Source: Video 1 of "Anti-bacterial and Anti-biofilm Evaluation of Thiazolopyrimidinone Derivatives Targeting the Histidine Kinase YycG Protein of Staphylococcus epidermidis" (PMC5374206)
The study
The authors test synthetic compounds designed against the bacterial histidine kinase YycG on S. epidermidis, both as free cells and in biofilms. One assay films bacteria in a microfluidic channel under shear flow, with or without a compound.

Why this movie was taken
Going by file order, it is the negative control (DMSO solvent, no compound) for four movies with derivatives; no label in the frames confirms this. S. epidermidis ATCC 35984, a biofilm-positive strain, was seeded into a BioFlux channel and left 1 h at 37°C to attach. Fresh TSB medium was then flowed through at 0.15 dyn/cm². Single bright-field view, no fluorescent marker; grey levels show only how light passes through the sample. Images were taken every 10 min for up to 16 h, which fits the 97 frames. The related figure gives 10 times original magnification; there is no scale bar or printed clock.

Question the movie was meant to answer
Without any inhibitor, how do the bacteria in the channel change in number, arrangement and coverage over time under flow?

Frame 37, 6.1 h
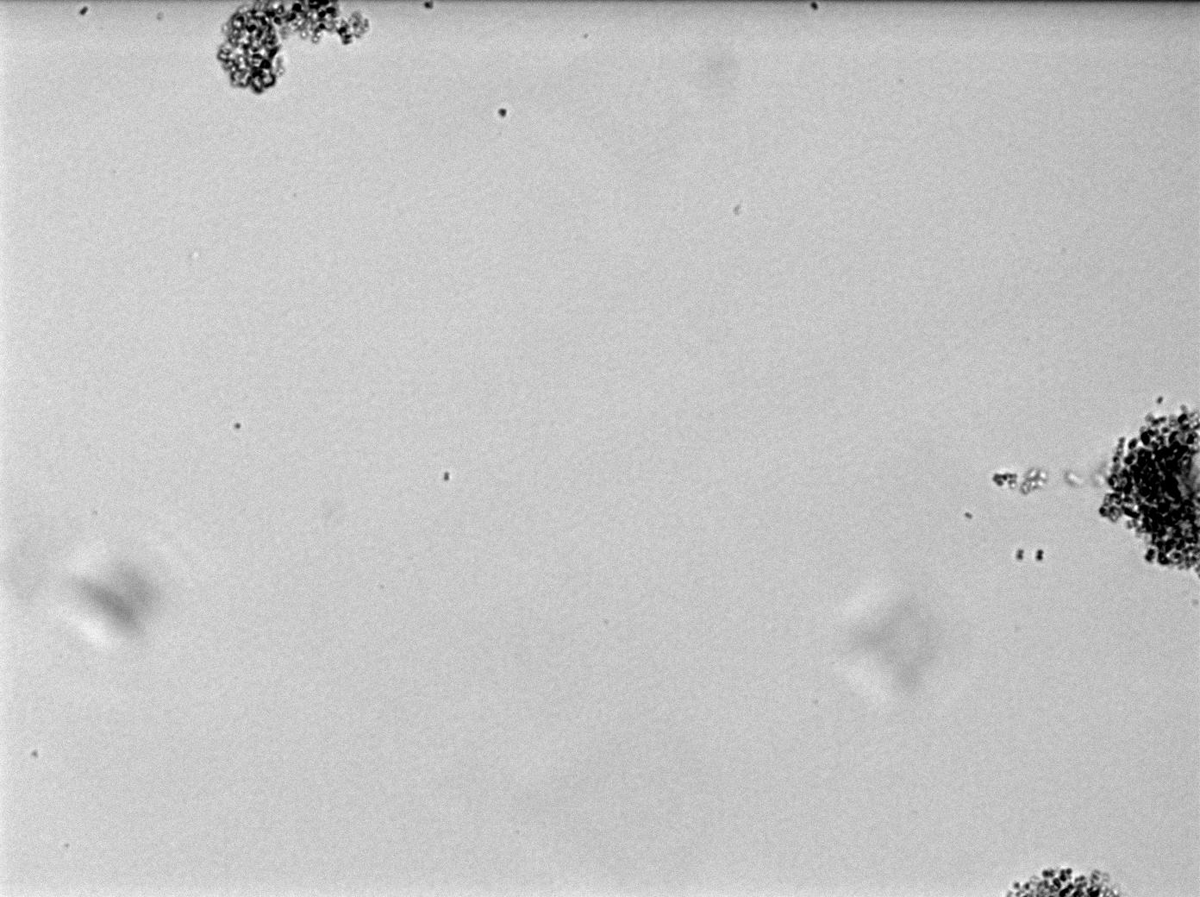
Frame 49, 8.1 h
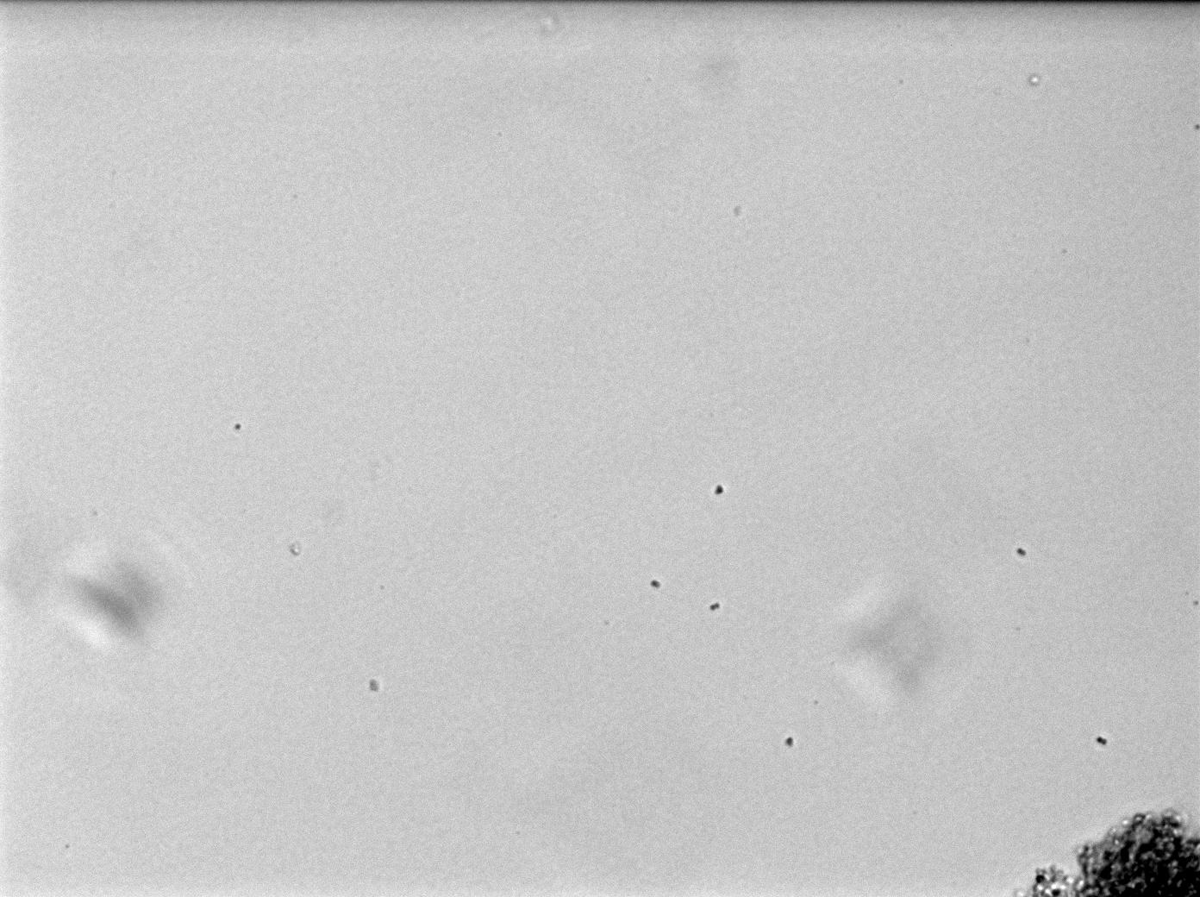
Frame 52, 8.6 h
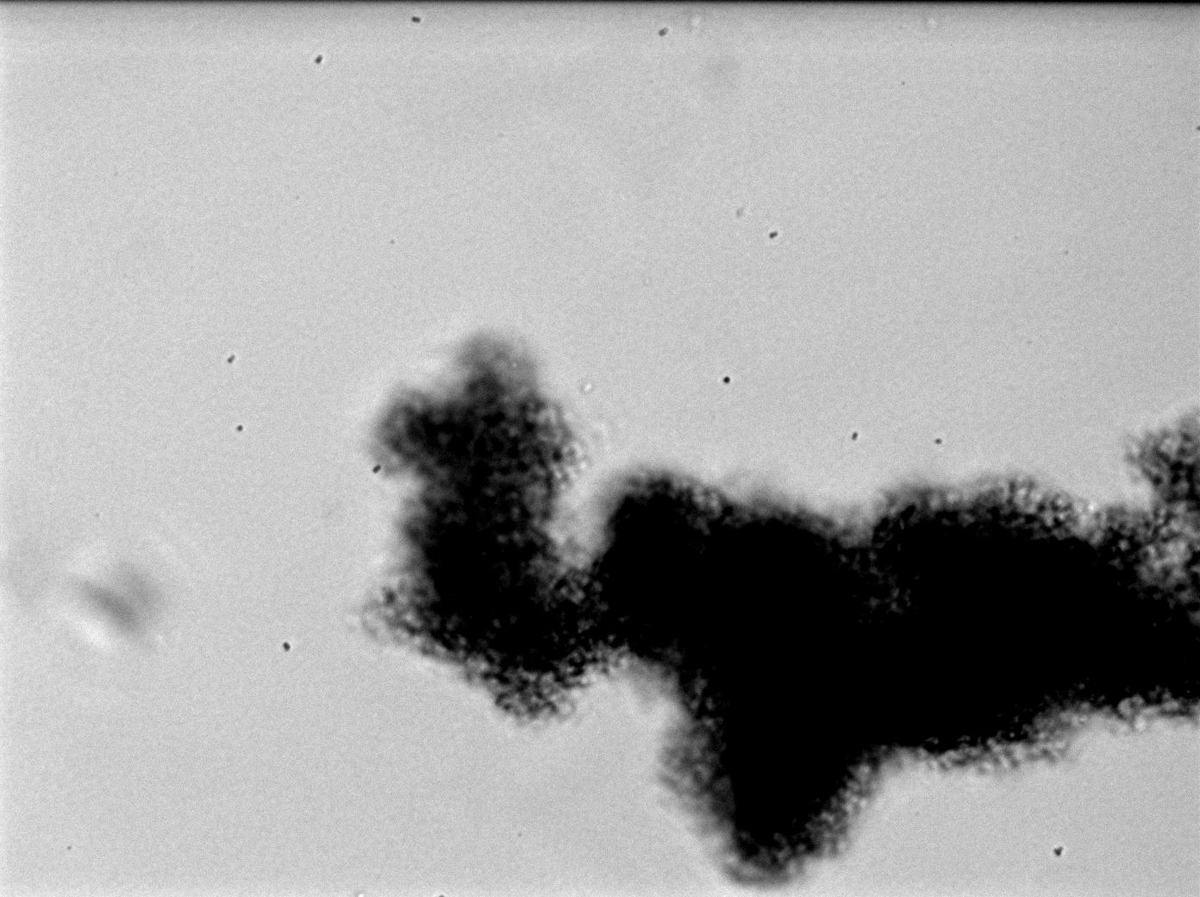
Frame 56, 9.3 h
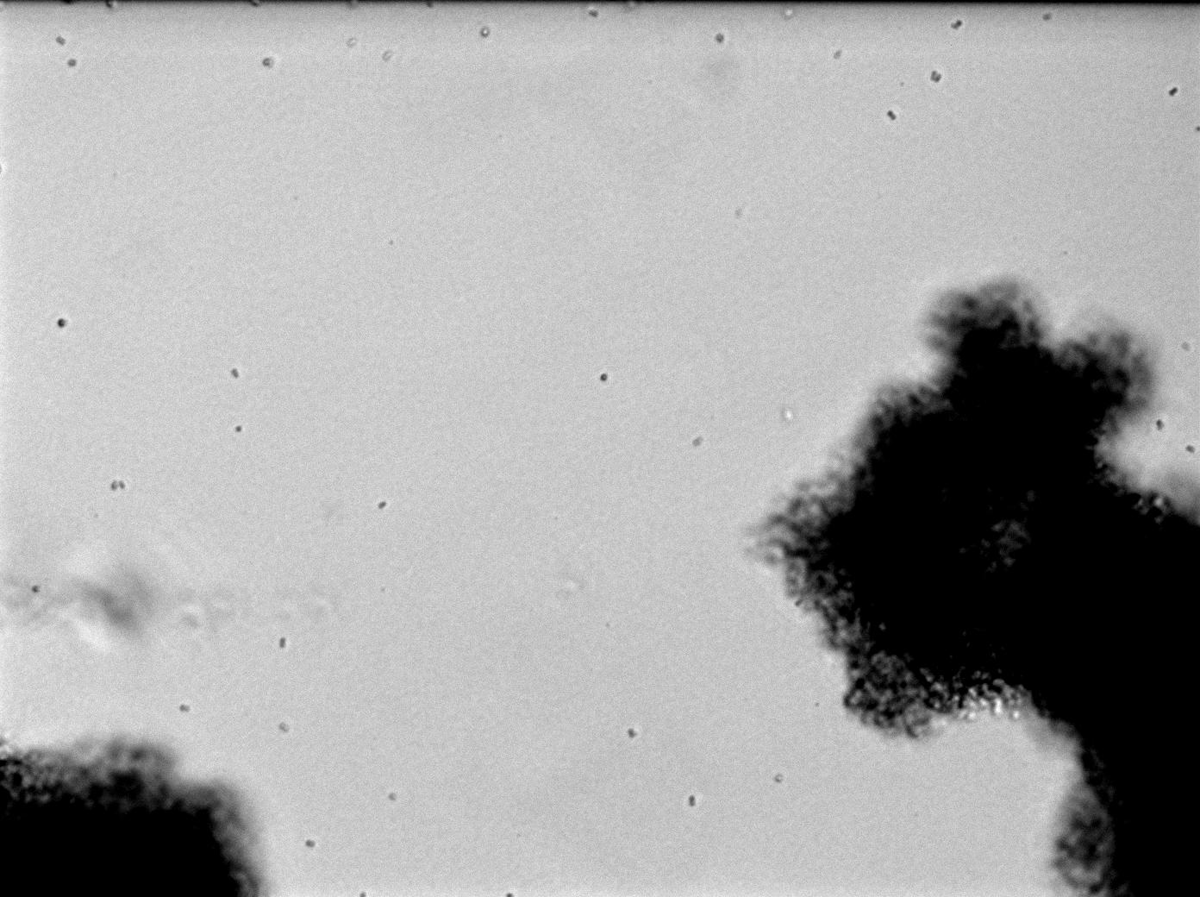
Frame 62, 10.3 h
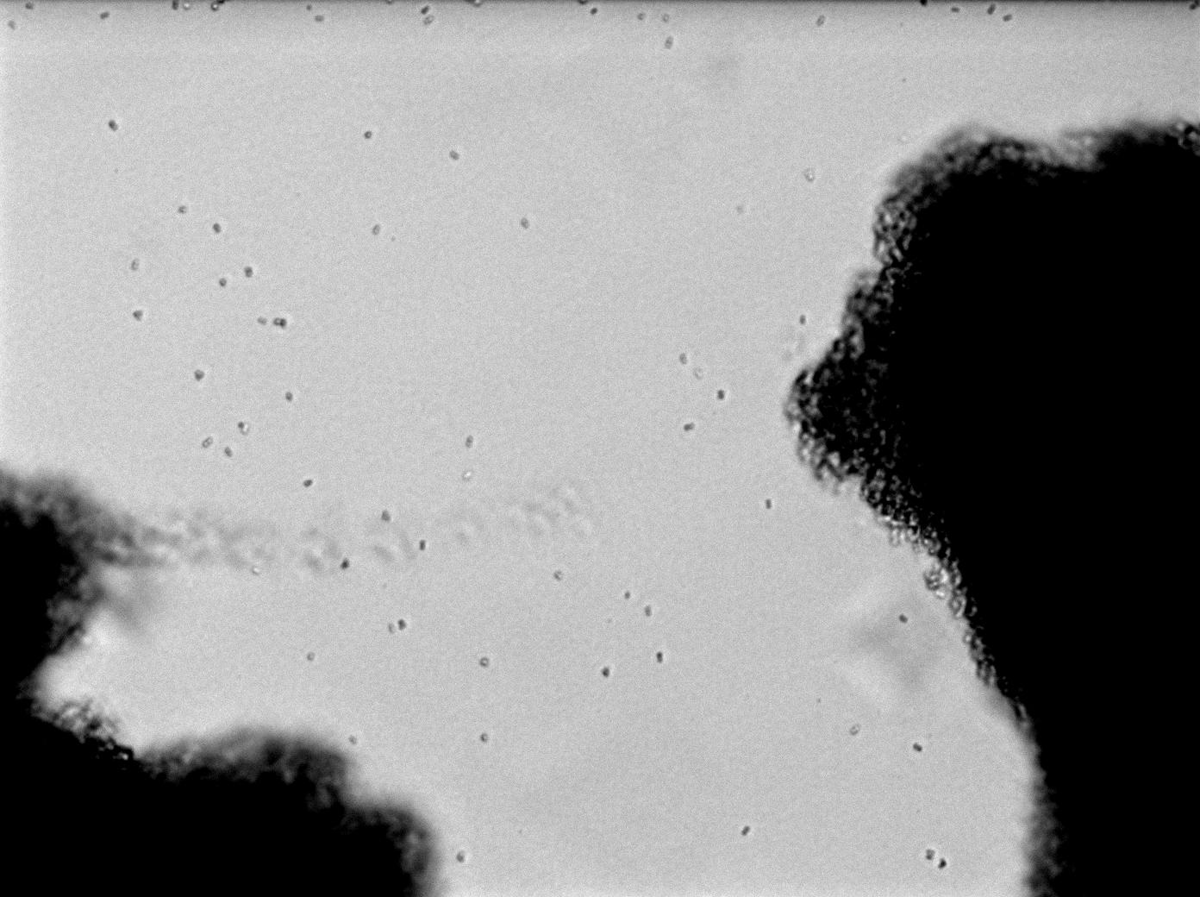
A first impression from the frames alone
The first incoming mass looks too large for one founder's descendants, suggesting that rolling colonies snowball. Seen: the mass at 8.6 h is lobed, necked and opaque. Scaled by the cell density of the 4.0 h microcolony, one layer of its visible part would hold very roughly two thousand cocci, and opacity means several layers. The measured 50-75 min doubling gives roughly 170-2,200 descendants per founder by 8.6 h. Locally, one cluster rolled onto a chain by 2.9 h and the downstream colony absorbed a neighbour by 5.4 h. Inference: sloughed colonies may collect others as they roll, so poor wall adhesion could speed the formation of very large aggregates. Faster growth upstream, or growth in a sheltered inlet, could also explain the size.

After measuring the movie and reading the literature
Giant drifting bacterial clump: merged colonies or growth?
A dense clump of perhaps tens of thousands of staphylococci drifts into view after about eight hours, and although small colonies were seen to join neighbours three times in this one movie, the clump's size cannot show whether it was built that way or grew from one or a few starting cells.

The decisive test, whether the mass has one founder or many, cannot be run on an unlabelled movie whose source lies out of view. The stand-in test, its size, proved inconclusive.

The control channel shows staphylococci that divide well but hold the wall poorly. At 8.2 h a far larger, opaque mass drifts in from upstream. The first reader argued that it is too large for one founder, so rolling colonies may collect others.

The mass is real. In frame 51 it covers about 250,000 pixels, with lobes and a neck. Cocci sit 10-11 pixels apart, so one layer would hold about 2,400-3,600 cells and a round body 16,000-59,000. Thickness is assumed: nearly half its pixels are clipped to black.

Three colonies doubled in 46-60 min by area, and two of them in 39-48 min by darkness. Over 500 min that spread yields about 400 to 6,000 descendants per cell, more for diplococci or with the attachment hour. At the fast end one founder could make the low estimate; at mid-range about ten or more are needed.

Joining of small colonies was clear in three events. Between frames 17 and 18 part of a cluster leaves its row and ends up with a downstream chain, total area conserved apart from one interval's growth. At frames 33-34 a drifting cluster joins the top-left colony. By 5.4 h the right colony meets its neighbour, but that added only about 10%, while its darkness kept doubling at the same rate. Only the first is a loosened colony picking up a downstream one. Against snowballing, at least five colonies or groups left view without visible pick-up.

The large mass shows no clear pick-up (0 of 1). Its outline is kept while it moves 660, 264, then 36 pixels per frame, so it slides and slows rather than visibly tumbling. A lower-right colony shifts and disappears as it passes: swept up or merely dislodged.

The four compound-treated movies hardly grow and cannot test the idea. The paper's Figure 3 shows a lobed mass, and its text says firmly attached; the passages read mention no drifting or merging. A BioFlux study of S. aureus already describes agglomerations that break loose upstream, and smaller ones that roll.

My reading: a detached upstream patch, probably from a few founders, built mainly by division with some joining. Two-colour seeding and whole-channel imaging would decide it.

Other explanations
1) Single-founder colony detached intact (about 20%). For: at 38-40 min doubling one diplococcus gives about 10,000-20,000 cells by 500 min, reaching the low round-body estimate. Against: the 46-60 min area doublings leave a shortfall of several-fold to roughly 100-fold, but area underestimates growth in thickness.
2) Snowballing proper, a rolling colony collecting many others (about 15%). For: one conserved pick-up by a loosened cluster (1 of 3 joinings); a second cluster joined a colony already on the wall. Against: the mass keeps its outline and shows 0 resolved pick-ups; one late joining added only about 10%; at least 5 departures without pick-up. The lower-right colony shifts in frame 51 and is gone in frame 52: swept up or merely dislodged.
3) Inlet or upstream mat breaking off intact (about 10% as sole cause). For: arrival in one piece; whole-field clearing at frame 89. Against: seeding came from the outlet side, so the inlet side may start sparse.
4) Optical overestimate: clipping can make few layers look opaque. This affects thickness and cell number, not the mass's existence.

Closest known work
Nearest, opened: PMC6637047, S. aureus in 350 x 70 um BioFlux channels. Same: large agglomerations that do not anchor and 'likely formed upstream outside the field of view, broke loose' and were carried down; at 0.45 dyn/cm2 smaller structures shed cells and roll downstream; channel blockage. Differs: species, shear (0.45-0.75 vs 0.15), and no size-versus-founder test in the sections read. Left as new: three small-colony joinings in S. epidermidis, one with area conserved.
PMC1082509, Rupp, Fux and Stoodley 2005: not available to open; known only by title, rolling migration of S. aureus biofilm under shear.
PMC9565521 (passages opened): fungal-bacterial assemblages move and merge, driven by hyphae, not flow.
PMC8481357 (not opened, abstract only): small Flavobacterium microcolonies merge by their own motility.
PMC8388712 (not opened, abstract only): S. aureus biofilms started by free-floating aggregates under shear.

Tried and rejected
Integrated darkness as thickness gauge for the mass: 45% of pixels clipped. Spot counts in dense colonies: under-count (about 140 px per spot), so pitch was used. Automated window on the lower pair lost it after frame 26; no values used from there. Frame 18-19 apparent pick-up of a tetrad: the 2,917 px cluster fits either of two sources, so not counted. Loss of wall cells in the path of the mass: not measured. Two-colour merging tests in staphylococci under flow: none found in searches, which covered titles and abstracts only.

